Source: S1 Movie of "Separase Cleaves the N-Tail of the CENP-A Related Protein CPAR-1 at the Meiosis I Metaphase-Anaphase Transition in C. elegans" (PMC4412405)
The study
C. elegans has two proteins related to the centromeric histone CENP-A, called HCP-3 and CPAR-1. The authors tag them with GFP and film live fertilised oocytes to follow each protein on chromosomes through oocyte meiosis and into the early embryo.

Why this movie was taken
It shows HCP-3, filmed in parallel for comparison with CPAR-1. The oocyte (strain OD421) expresses GFP::HCP-3, tagged at the N-terminus, from a single-copy transgene under its own control regions; according to the paper it is the only source of HCP-3 in this strain and replaces the deleted gene's function. There is one greyscale panel, apparently the GFP channel alone; brightness reports GFP::HCP-3, which is found on chromosomes. Filming takes place in meiosis I and starts at prometaphase I. Each frame is a maximum projection of 5 planes 2 µm apart (8 µm thick), with frames taken every 20 s. The field is 13.1 x 13.1 µm, anterior to the left. No clock or scale bar is visible in the frames supplied.

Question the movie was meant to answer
How do the chromosomes marked by GFP::HCP-3 move during meiosis I, and what happens, if anything, to the GFP signal on them over that time?

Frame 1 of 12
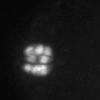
The system is a fertilised C. elegans oocyte in meiosis I. It normally carries six bivalents, each a pair of homologues held together by a crossover and by cohesin. The spindle forms without centrosomes; it normally gathers the bivalents at its equator, shortens and turns end-on to the cortex. Separase then cleaves cohesin between the homologues, so that one set goes to the polar body and the other stays in the egg. Worm chromosomes are holocentric, and earlier work found HCP-3 broadly on meiotic chromatin yet largely dispensable for oocyte segregation, unlike its essential role in mitosis. Here GFP::HCP-3 follows the chromosomes and also tests whether the protein, or at least its tagged N-terminal end, stays on them as they separate, for comparison with CPAR-1.

The oocyte is now at prometaphase I. The bivalents are condensed and packed into a group about 4 µm across, in roughly three tiers, with no two separated sets and no clear single plate. About eight lobes are distinguishable; more than six probably means that some are halves of one bivalent, although projection overlap prevents a firm count. HCP-3 fills the chromatin rather than marking one point per chromosome, and the surrounding cytoplasm is nearly dark, so most detectable protein is chromosome-bound.

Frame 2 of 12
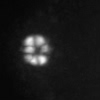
The bivalents are probably congressing: spindle microtubules and chromosome-associated motors appear to be sorting them into a more regular array. The irregular three-tier group has become a rounder one of about seven distinct lobes around a dark centre, slightly narrower at about 3.4 µm. Such a ring could be a forming plate viewed partly end-on, with bivalents spread around central microtubules. Alternatively, the anterior and posterior lobes that face each other in each tier could be homologue halves seen from the side, with the gap marking the region where they join; the spindle is unlabelled, so its axis is unknown.

The faint cytoplasmic fluorescence ends only about 1 µm anterior to the group, so the chromosomes lie close to the oocyte's edge, where a meiotic spindle is expected. The whole group has also shifted by about 1.3 µm, roughly parallel to that edge. Spindle sliding along the cortex, cytoplasmic streaming and drift of the embryo would all look alike, because the edge gives no landmark in that direction. The chromosomes have not split into two sets, so anaphase has not visibly begun. GFP::HCP-3 still fills every lobe at broadly similar brightness, showing no clear loss during this rearrangement.

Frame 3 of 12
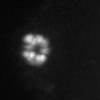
The oocyte still holds its chromosomes in one ring-like group, while the bivalents probably tilt and jostle on the spindle. The dark centre persists and the group stays about 3.5 µm wide, which favours a real ring-like arrangement over a chance gap. Several lobes now look subdivided: about ten can be picked out, with paired lobes along one side and fainter chromatin beside them.

Tilting could bring both homologues of some bivalents into view; alternatively, chromosomes at different depths now overlap differently in projection. Early loosening between homologues is possible, but no two sets have moved apart, so these frames do not show anaphase. The earlier displacement has largely stopped, so this interval is mainly internal rearrangement.

GFP::HCP-3 remains throughout the chromatin. One mid-ring lobe is clearly dimmer while others stay bright; rotation or a shift in depth between the 2 µm planes explains this better than selective loss of HCP-3, and the cytoplasm shows no matching rise.

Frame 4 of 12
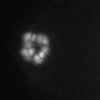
The bivalents are probably still turning and settling on the spindle, and homologues are not yet separating into two sets. The ring keeps its size and position, so there is no net movement toward the poles, but narrow dark clefts now divide its chromatin into about ten or eleven lobes. Several lie in close pairs, which suits homologue halves of six bivalents, where twelve would be expected. The pairs point in different directions: most lie roughly along the anterior–posterior axis, but one on the posterior side has turned obliquely. This fits individual bivalents tilting better than a coordinated anaphase split, though sister or neighbouring chromosomes resolved more clearly by a change in focus could look similar.

GFP::HCP-3 still marks every lobe, but signal is lower across most of the ring, especially along one side. Bleaching or a depth shift could explain this; beginning loss of HCP-3 is possible, and one interval cannot decide. The cytoplasm does not visibly brighten, although released protein could be too dilute to see.

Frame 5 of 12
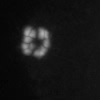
The homologues are probably beginning to part, although this is not yet a clear anaphase. The ring now reads as two facing arcs, one anterior and one posterior, each with about five or six lobes, as expected if six bivalents were releasing one homologue to each side. A dark channel opens both ends of the ring and joins its wider centre, so the future axis of separation may lie roughly anterior–posterior. However, the group is still about 3.7 µm across that axis, so the outer chromosomes have hardly moved poleward. Reorientation of a ring of intact bivalents remains possible. The whole group has also shifted by about 0.8 µm across the anterior–posterior axis, which is not segregation.

GFP::HCP-3 remains on both arcs and is more even: the brightest lobes have dimmed, while several faint ones have recovered. That local recovery suits changes in depth or tilt, but the summed chromosomal signal has fallen by a further tenth or so, after a drop of about 15% in the previous interval. Redistribution alone does not account for this, so bleaching or a gradual loss of HCP-3 remains open as well.

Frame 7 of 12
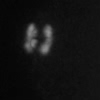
Homologues are now segregating in early anaphase I: the two facing arcs have become separate, roughly parallel plates, one anterior and one posterior. The channel between them runs the full length of the group and has widened from about 0.4 to 0.9 µm. This makes frame 5's alternative, a turning ring of intact bivalents, much less likely. Separase has probably cut the cohesin holding homologues together, and spindle microtubules are drawing or pushing the sets apart.

Plate centres have separated by only about 0.2 µm in 40 s, to about 2.1 µm, and the outer span is still about 3.8 µm. Most of the gap therefore comes from inner chromatin moving outward and each set compacting. One anterior lobe still sits on the inward side, perhaps trailing or at another depth.

GFP::HCP-3 stays on both sets, so its tagged end persists through homologue release. Its summed signal has nevertheless fallen by about a quarter in 40 s, equally on the two sets, with no cytoplasmic rise. An equal fall makes tilt of one plate an unlikely cause; bleaching, a shared change of depth or partial loss of HCP-3 could explain it.

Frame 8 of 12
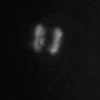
Anaphase I is continuing slowly: the homologue sets are tightening into plates while moving apart only a little. The dark channel now runs clear between them, about 0.9–1.2 µm wide, and plate centres have parted by about 0.2 µm in 20 s. The posterior chromosomes have merged from a bowed row into a nearly continuous bar. The inward anterior lobe now lies closer to its plate, which fits a trailing chromosome catching up, though a depth change could look similar. Microtubules between the sets probably help drive separation, as shown in other work on worm oocytes (PMC5684144), but they are unlabelled here.

Both sets also moved about 1.1 µm posteriorly together, and the edge of the oocyte's faint cytoplasm moved the same way by about 1 µm or slightly more. The cell's anterior end has therefore shifted with its chromosomes, by embryo movement or drift, rather than the spindle leaving the cortex. The anterior set stays close to that edge.

GFP::HCP-3 still coats both sets. The anterior set is somewhat dimmer while the posterior holds its brightness; tilt or depth explains that asymmetry better than general HCP-3 loss, and the cytoplasm remains dark.

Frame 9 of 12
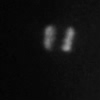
Anaphase I is continuing and has picked up slightly: the homologue sets are both moving apart and compacting. Their centres are now about 2.5 µm apart, roughly 0.3 µm more than 20 s ago, and the clear zone between them has widened to about 1.3–1.5 µm. The anterior plate has shortened from about 3.6 to 3.2 µm and the posterior from about 3.9 to 3.6 µm, so the chromosomes are drawing together sideways as they separate.

The inward anterior lobe has lost its dark boundary and become a faint shoulder on its plate, which supports a trailing chromosome rejoining its set, although the anterior set also looks blurrier and a depth change may contribute. No chromatin visibly bridges the sets, so homologue release appears complete. Both sets again moved posteriorly together, by about 1.5 µm, and the oocyte's cytoplasmic edge moved with them, so this too is movement of the cell's anterior end rather than segregation. The anterior set now lies at that edge, with the posterior set inside the cytoplasm.

GFP::HCP-3 holds nearly steady on both sets while they separate, with the posterior still brighter. This interval therefore gives no sign of abrupt loss at anaphase.

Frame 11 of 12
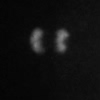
Anaphase I is now driving the homologue sets clearly apart: their centres are about 3.3 µm apart, up from 2.5 µm 40 s ago, and their outer span has grown from about 4.0 to 5.1 µm. Outer chromatin is therefore moving apart too, unlike in early anaphase. Elongating microtubules between the sets probably push them: in other worm oocytes, laser cutting showed the central spindle to be essential for separation (PMC5684144). No chromatin visibly bridges the gap.

The egg's faint cytoplasm now ends near the posterior face of the anterior set, so that set sits at or just beyond the cell's edge while the other stays inside. This is what the set bound for the polar body should do, although no membrane marker confirms it.

Each set stays about 3.2–3.4 µm long, so the earlier sideways compaction has not clearly continued. Instead both plates broaden and bow, the anterior with its ends trailing inward, the posterior with a notch facing outward. Uneven chromosome movement or tilted plates could produce this. The pair has also moved about 1.3 µm anteriorly, reversing its previous shift.

GFP::HCP-3 remains on both sets. The posterior has dimmed to nearly match the anterior, but its signal covers more area; tilt, defocus or bleaching could explain this, and the cytoplasm stays dark.

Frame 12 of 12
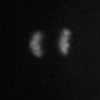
Anaphase I is continuing at a similar or slightly faster pace: the homologue sets' centres are about 3.7 µm apart, up from 3.3 µm 20 s ago, and the clear zone has widened from about 1.8 to 2.2 µm. This fits continued lengthening of the spindle between them, though microtubules are unlabelled. No chromatin visibly bridges the sets.

The edge of the egg's cytoplasm now passes between the two sets: the posterior set lies inside, while the anterior set projects beyond it into a dark region. The anterior set is therefore probably entering the first polar body; in other worm oocytes extrusion begins at about this separation, 3.5 µm (PMC5684144). Without a membrane marker, extrusion cannot be called complete. The posterior set has straightened into a narrower bar and its outward notch has mostly filled in, so that notch was probably a passing tilt or an uneven chromosome position. The anterior set stays bowed, its ends still trailing toward the middle.

GFP::HCP-3 still covers both sets at the previous brightness. Its summed signal is less than half that at prometaphase, having declined over about 100 s around homologue separation and then levelled off, rather than dropping abruptly. Bleaching, depth or partial loss could explain the decline. HCP-3's tagged N-terminus therefore remains detectably chromosome-bound through the filmed part of anaphase I, the benchmark for CPAR-1.

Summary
The oocyte segregates homologous chromosomes on an unlabelled acentrosomal spindle close to its anterior edge, and GFP::HCP-3 reports the chromosomes. At prometaphase I (0 s), the bivalents formed a packed, three-tiered group. They rearranged into a ring-like group by 20–40 s, and at 60 s its lobes resolved into about ten or eleven, probably homologue halves. At 80 s two facing arcs appeared. By 120 s they were separate plates, consistent with separase having cut the cohesin between homologues. Set centres were then about 2.1 µm apart, and early separation came mainly from the inner gap opening and chromatin tightening. By 160 s the centres were 2.5 µm apart, and by 220 s 3.7 µm, with outer edges also moving apart; elongating microtubules between the sets probably push them, as in other work (PMC5684144). No visible chromatin bridge remained. By the end the edge of the faintly fluorescent cytoplasm passed between the sets, leaving the anterior set outside it, probably on its way into the first polar body. HCP-3 stayed on both sets, but its summed signal roughly halved around homologue separation. Completed extrusion is not shown.

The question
The movie clearly answers how the chromosomes move: bivalents regroup (frames 1–4), homologues begin to part (5–7), and two sets separate with increasing speed (7–12). It partly answers what happens to HCP-3. GFP::HCP-3 remains easily detectable on both sets to the end, so its tagged N-terminus is not wholly lost at anaphase I. Its summed signal falls steadily by about half between frames 3 and 8, then stays nearly level. Bleaching, defocus, altered chromosome overlap or partial loss could explain this; a dark cytoplasm cannot exclude diluted protein. In the paper's companion movie, GFP::CPAR-1 loses about 90% of its chromosomal signal within 60 s as the plates part, while histone H2B on the same chromosomes changes little. HCP-3's decline is thus slower and incomplete.

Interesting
1. The HCP-3 signal fell mostly before and during early homologue separation, then levelled off. Bleaching alone should continue, and the faint cytoplasmic signal dimmed far less. In companion movies, CPAR-1::GFP and the GFP::CPAR-1 mutant pass through the same split without such a drop, so changing overlap is also a weak explanation, and limited release is possible. Confidence is low, because illumination may differ between films. Integrated GFP measured against mCherry::H2B, with bleaching controls, a C-terminal tag and separase depletion, would test it.

2. The dark centre of the early ring opened into the gap between homologue sets. Its facing lobes already lay anterior and posterior, along the later axis of separation, so it was more simply the region between homologues seen side-on; an end-on spindle that rotated before anaphase is less likely but not excluded. Confidence is moderate. Labelling tubulin and AIR-2 (Aurora B) with finer z-steps would distinguish these.

3. Separation rose from roughly 0.7 µm/min (frames 7–9) to 1.2 µm/min (9–12), and the anterior set bowed with trailing ends as it passed the edge of the cytoplasm. Pushing by central microtubules could produce both, and closing of the polar-body neck could add to the bowing. Confidence is moderate for the acceleration, low for the mechanism. Tracking poles, chromosomes and a membrane marker in three dimensions, with the central spindle cut by laser, would test it.

